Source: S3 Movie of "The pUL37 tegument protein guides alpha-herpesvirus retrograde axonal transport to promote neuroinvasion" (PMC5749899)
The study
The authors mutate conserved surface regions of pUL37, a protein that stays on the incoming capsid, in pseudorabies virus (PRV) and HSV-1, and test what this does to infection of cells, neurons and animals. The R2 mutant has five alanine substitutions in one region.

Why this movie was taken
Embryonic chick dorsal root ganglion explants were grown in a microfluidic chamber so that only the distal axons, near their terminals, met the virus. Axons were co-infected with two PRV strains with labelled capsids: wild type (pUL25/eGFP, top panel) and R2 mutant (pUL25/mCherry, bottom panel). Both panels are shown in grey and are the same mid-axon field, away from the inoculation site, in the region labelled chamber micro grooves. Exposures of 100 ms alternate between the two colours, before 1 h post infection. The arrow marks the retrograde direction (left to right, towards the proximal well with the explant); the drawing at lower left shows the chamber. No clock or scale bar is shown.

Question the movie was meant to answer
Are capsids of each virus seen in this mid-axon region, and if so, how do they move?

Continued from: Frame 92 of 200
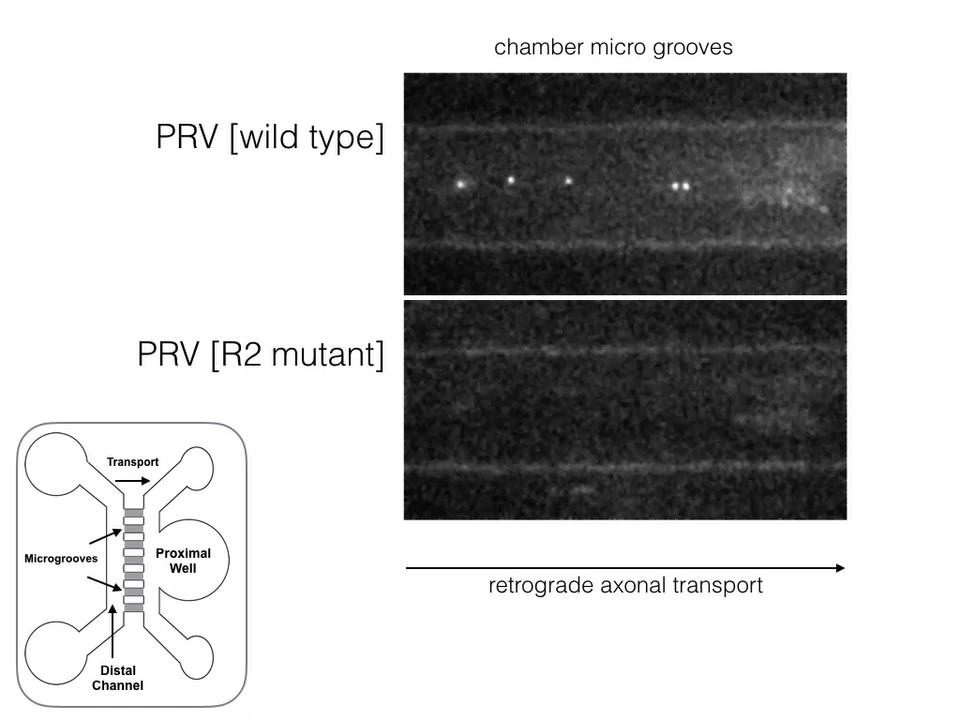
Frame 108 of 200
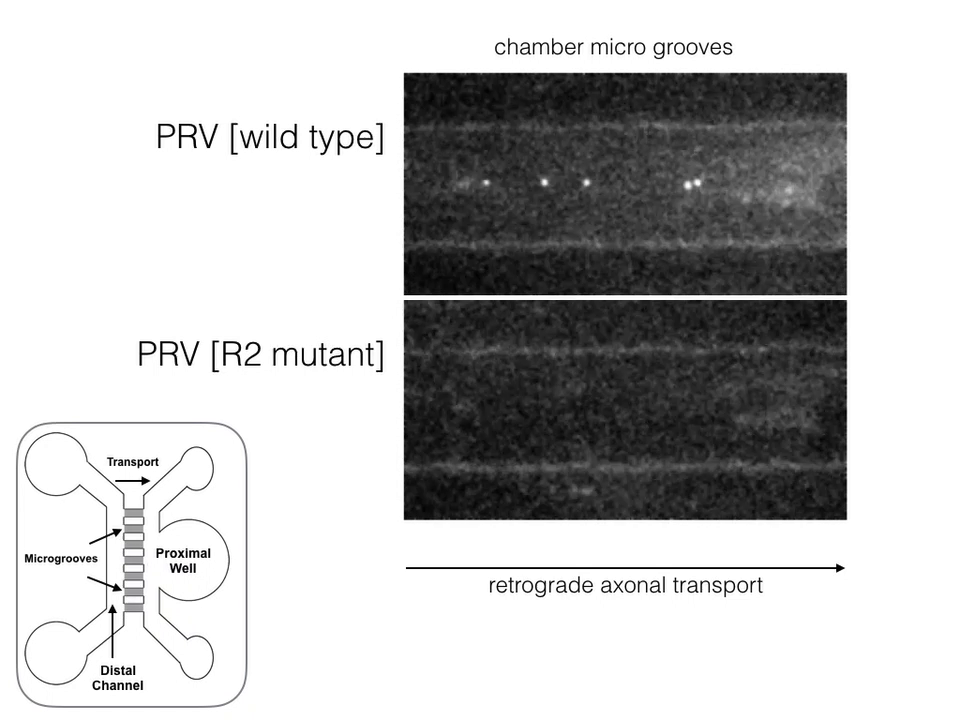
The second wild-type capsid catches the leader, and the two then wait together before separating. Their pUL25/eGFP puncta blend into one brighter spot that barely advances for about half the interval. At the end it splits again: one capsid moves quickly toward the soma and the other stays behind. Their separation argues against lasting attachment. Before the meeting the leader was the brighter of the two, and after the split the slightly brighter one is behind, so the second has perhaps overtaken; while blended they cannot be told apart, and the leader may instead have left first. Because the second stopped where it met the stalled leader, a local obstacle or crowding there deserves more weight, although coincident lapses in dynein engagement remain possible.

The third capsid runs, pauses midway with a backward slip of about half its own width, and restarts. Its pause lies close to where the second had paused around frames 32 to 42. The fourth has left its stop and speeds up, closing on the third, so those two still behave independently. The fifth leaves the autofluorescent material behind, confirming overlap there.

No moving R2 capsid appears; the faint fixed spots in its channel persist without travelling.

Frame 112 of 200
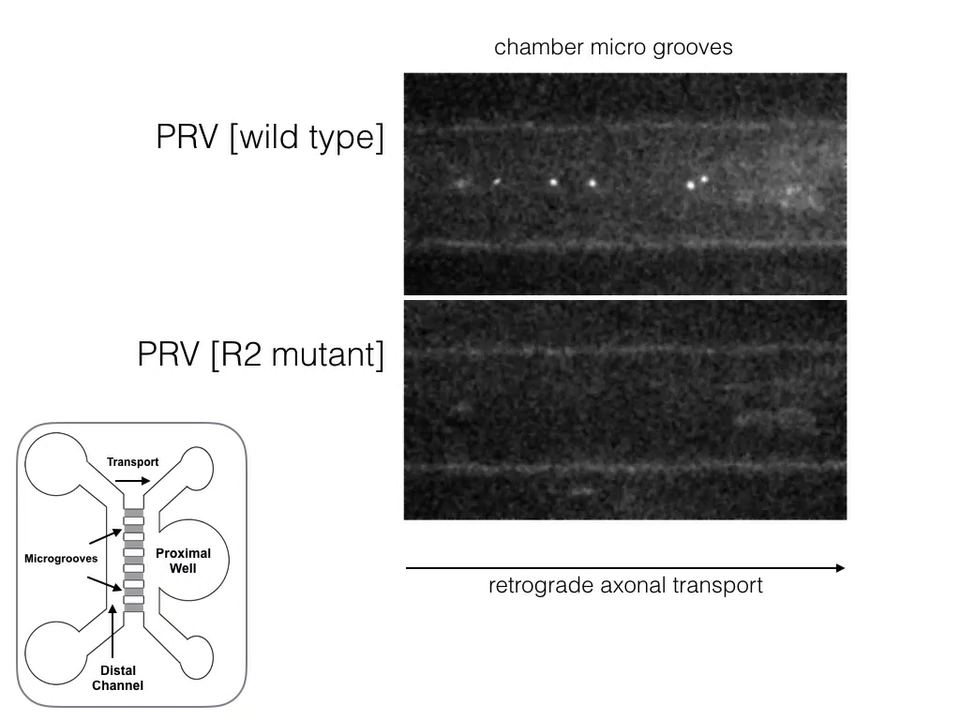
The two wild-type capsids that had waited together keep separating, which confirms that they were not firmly attached. The front pUL25/eGFP punctum advances steadily toward the soma while the rear one only creeps, so the gap between them widens. The front capsid also shifts slightly sideways, off the line the rear one occupies. It may be following a bend in the axon, or running on a different microtubule or a neighbouring axon. If the two were on separate tracks, their earlier meeting need not have been a collision, so the local obstacle raised last time remains only a possibility. The rear capsid's path should help decide.

The third, fourth and fifth capsids all run retrogradely without reversing. The fifth is fastest and the third slowest, so the spaces between them narrow slightly, as expected if dynein drives each capsid independently.

Still no moving pUL25/mCherry punctum appears; R2-channel signal remains at the stationary background spots and haze.

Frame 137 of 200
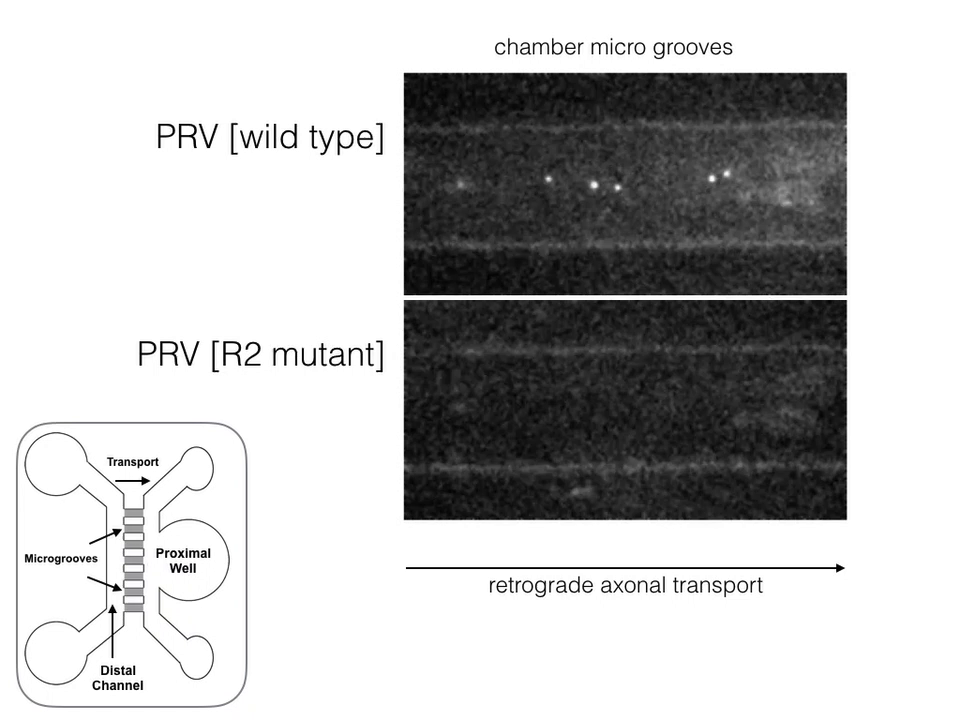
The two lead wild-type capsids draw together again and then part, without joining. The rear pUL25/eGFP capsid runs early while the front one slows to a creep, closing the gap to about a third. The front capsid then speeds away and the rear nearly stops, in roughly the stretch where the front had slowed. Slowing there in turn makes a local hindrance, such as crowding or a microtubule end, somewhat more plausible, though chance lapses in dynein engagement could look the same.

The rear capsid also makes nearly the same sideways shift as the front one, so a bend in a shared axon or bundle now looks likelier than separate paths.

The third capsid hesitates briefly and the fourth gains on it, after which they advance at similar speed. The fifth makes the longest, steadiest run. None clearly reverses.

Still no moving pUL25/mCherry punctum appears, so R2 capsids remain undetected along a route wild-type capsids keep using.

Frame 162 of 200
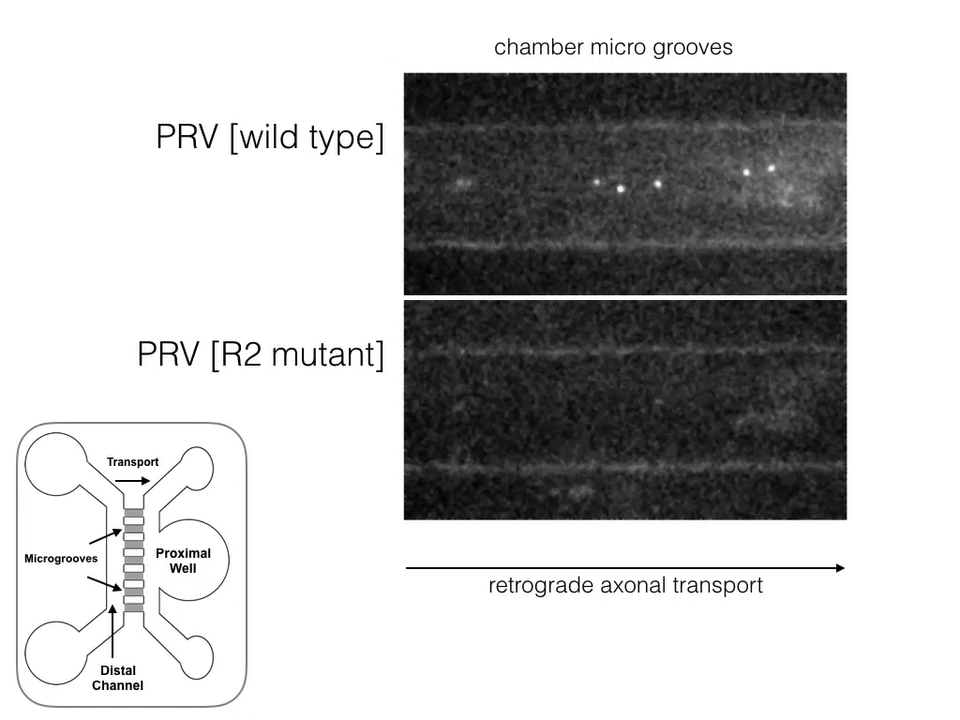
The fourth wild-type capsid runs backward for a short distance toward the terminals, the first clear reversal in this movie. Its pUL25/eGFP punctum runs toward the soma until about frame 157, then turns abruptly and retreats a little more than its own width in six consecutive small steps, at roughly two-thirds of its earlier forward pace. The retreat widens its gap to the third capsid and brings it closer to the oncoming fifth. In other work, HSV-1 and PRV particles make occasional rapid reversals, and HSV-1 capsids can bind dynein and kinesin-1 together (PMC2900298). A momentary kinesin win over dynein is therefore plausible here, though recoil of a stretched tether could also pull a capsid back.

The third capsid slows late but keeps moving forward, while the fifth runs evenly until it stops at the very end. The rear lead capsid soon leaves its near stop and then matches the steady front one, so their gap widens early and stays nearly constant. Any hindrance where both slowed was brief and passable.

Net motion of all five remains retrograde. In the last few frames a faint spot appears in the R2 channel about one punctum width from the third wild-type capsid, but it stays fixed. An R2 capsid drifting into focus and flickering background are both possible; no moving pUL25/mCherry punctum appears.

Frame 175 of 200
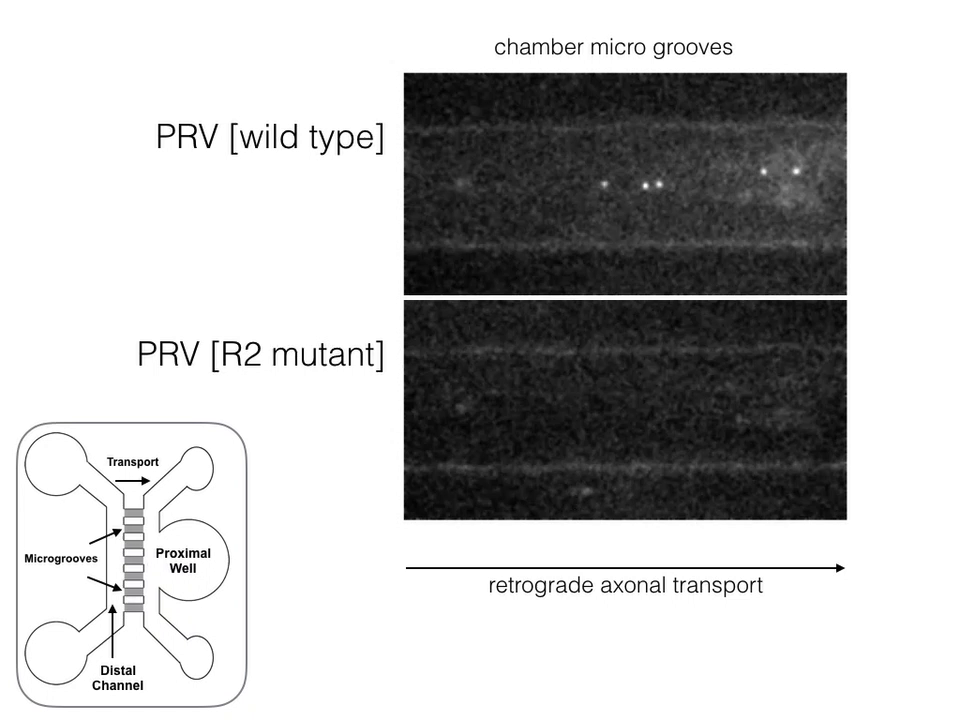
The fourth wild-type capsid recovers from its backward run and becomes the fastest runner, so if kinesin did win there, dynein soon regained control. Its pUL25/eGFP punctum barely moves at first, then runs steadily toward the soma. It cuts the gap to the third capsid to roughly a third, though the two stay separate.

The third advances briefly, then stalls and slips back by about two-thirds of its own width. The slip is small but continues over several frames, so brief backward steps are not limited to the fourth capsid. It stalls close to where the leader had stood still around frames 36 to 51. The fifth, which had been running evenly, stands still for the first half and then crawls, falling behind the fourth. With a runner between two slow capsids, a shutdown of transport across the axon is unlikely; dynein engagement probably fluctuates on each capsid, perhaps more often at certain places on the track.

The lead pair keeps going into the proximal haze. The rear one hesitates midway, so the gap widens by nearly a third.

The faint fixed spot in the R2 channel fades before the end without travelling, and no moving pUL25/mCherry punctum appears. All five wild-type capsids remain trackable.

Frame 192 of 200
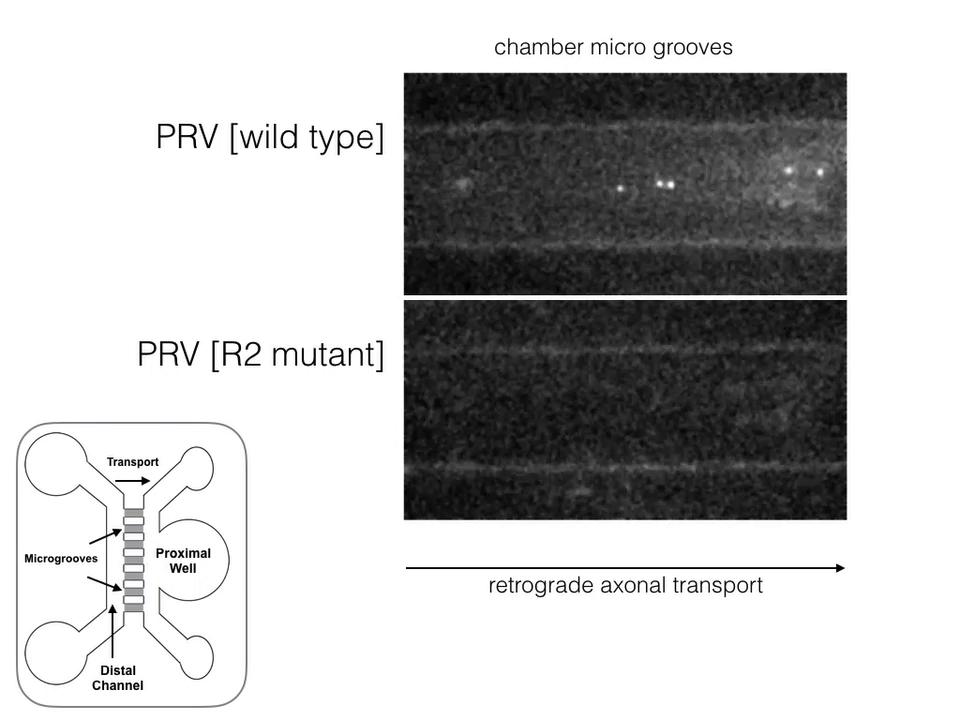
The fourth wild-type capsid catches the third and very probably passes it, so a stalled capsid need not block the route. The third pUL25/eGFP punctum stays put while the fourth runs up to it; they blend into one brighter spot, then one leaves toward the soma and the other remains almost exactly where the third had stalled. The brighter of the two was behind before the meeting and is ahead after it, and the moving capsid's pace is much the same on both sides, as expected if the fourth simply ran through. An exchange, with the third restarting as the fourth stopped in its place, would have to reproduce both features and is less likely, though not excluded. Overtaking would fit parallel microtubules, or dynein stepping between tracks, within one axon or bundle. Their separation again argues against stable attachment.

The lead pair keeps moving through the proximal haze with its gap nearly unchanged, as two similarly engaged cargoes would. The fifth capsid advances and then stops over the last few frames. It halts at the spot where the fourth had ended its backward run and turned around frame 163. None reverses clearly.

Still no moving pUL25/mCherry punctum appears. A detectable R2 capsid is missing from this route, but mid-axon imaging cannot show whether entry or transport failed.

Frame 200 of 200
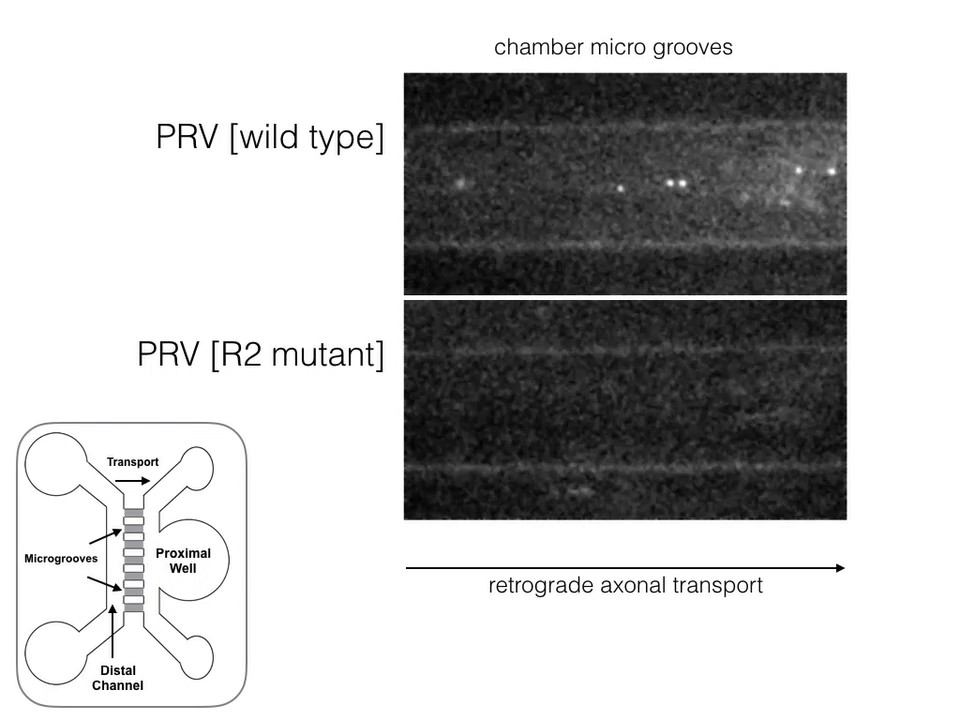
The capsid left behind where the third had stalled is moving again, so that stop was temporary, probably a lapse in dynein engagement. Its pUL25/eGFP punctum and the one just ahead step toward the soma side by side, their gap almost unchanged, and the lead pair covers nearly the same distance. Four capsids at one pace suggest similar dynein-driven runs. The close pair could also be coupled, but both arrived separately. The fifth capsid stays completely stopped while its neighbours run. It waits where the fourth had turned, and other pauses in this movie also fall in shared places, so local features of the track probably add to the independent switching of each capsid.

No moving pUL25/mCherry punctum ever appeared, against five wild-type capsids that each travelled about half to two-thirds of the field's length toward the soma. Wild-type capsids show the groove supports transport, so R2 capsids probably fail to sustain dynein-driven movement, consistent with the mutated pUL37 surface being needed for it. Failed entry, delay beyond this early window, or weaker mCherry detection cannot be excluded from this field alone.

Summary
Sensory axons carry incoming PRV capsids from exposed terminals toward the nucleus. In other work, dynein recruited by tegument proteins pulls capsids along microtubules. The movie has no clock, so times are frame numbers, all before 1 h post infection.

Three wild-type (pUL25/eGFP) capsids were already mid-axon at frame 1 and were clearly moving retrogradely by frame 7. A fourth appeared by frame 17 and a fifth by frame 39, along nearly the same line. Each alternated runs and pauses: the leader stood still around frames 7–17, 36–51 and 68–90, often while neighbours moved. Capsids met and parted around frames 95–106 and 181–188, and drew close without merging around 123–133. The fourth made a clear short reversal at frames 157–163; the third slipped back slightly twice. By frame 200 the lead pair had entered the proximal haze, and all five had travelled about half to two-thirds of the field retrogradely. Dynein engagement that fluctuates on each capsid, with some influence of place along the axon, probably explains this. No moving R2 capsid appeared; its channel showed fixed background and one brief, fixed faint spot.

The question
Wild-type capsids are seen mid-axon: five travel toward the soma in stop-and-go runs, with only brief, short reversals (compare frames 1, 35, 82, 137 and 200). No R2 capsid is convincingly seen, so R2 movement cannot be described. Outside the proximal haze, a moving punctum even a tenth as bright as the wild-type ones would have stood out. The lasting spot in the R2 channel within the groove stays fixed, coincides with a blurred wild-type-channel spot and fades, as autofluorescent material probably would. A second faint spot, at frames 159–168, never moves; a stuck R2 capsid is not strictly excluded for either.

The movie answers clearly for this field. It only partly explains the difference: co-infection makes unhealthy axons unlikely. The study's S1 movie, made without the chamber at 3–4 hpi, shows many pUL25/mCherry R2 capsids in axons, moving back and forth or standing still with little net progress. Impaired sustained transport is therefore likelier than a complete failure to enter axons or to be detected. Delay, unequal inocula or weaker entry at terminals remain possible here. In mice, an HSV-1 strain with the same R2 substitutions still reached ganglia at reduced levels (PMC12772277), so absence in one early field need not mean no transport at all.

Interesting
1. Different capsids pause at the same places at different times: the third and fourth (around frames 49–56 and 88–93), the leader and third (36–51 and 166–193), the lead pair (118–128 and 133–140), and the fifth where the fourth had turned. About two-thirds of pauses lie within one punctum width of another capsid's, against about a quarter expected by chance. A microtubule end, crowding or a resident organelle could hinder dynein there. Confidence is moderate, since there are few pauses and the pattern was noticed afterwards. Mapping pauses from many capsids against labelled microtubule ends and mitochondria would test it.

2. Capsids merge optically, then separate, and the fourth very probably passes the third (frames 175–192): the brighter capsid goes from behind to ahead with its pace little changed. The second may likewise have passed the leader around frame 106, on weaker brightness evidence. This suggests parallel tracks or side-stepping, within one axon or a bundle. Two-colour wild-type capsids, with super-resolution imaging of axons and microtubules, would resolve it.

3. The fourth capsid runs back by a little more than its own width at frames 157–163, then becomes the fastest runner by 175. The reversal is well supported, its cause is not: kinesin may briefly oppose dynein, or a stretched tether may recoil. Alphaherpesvirus pUL36 binds both dynein/dynactin and kinesin-1, and pUL37 regulates kinesin-1 (PMC11323796), so losing that control could leave R2 capsids shuttling. Faster tracking with kinesin-1 inhibited or depleted would test both ideas.

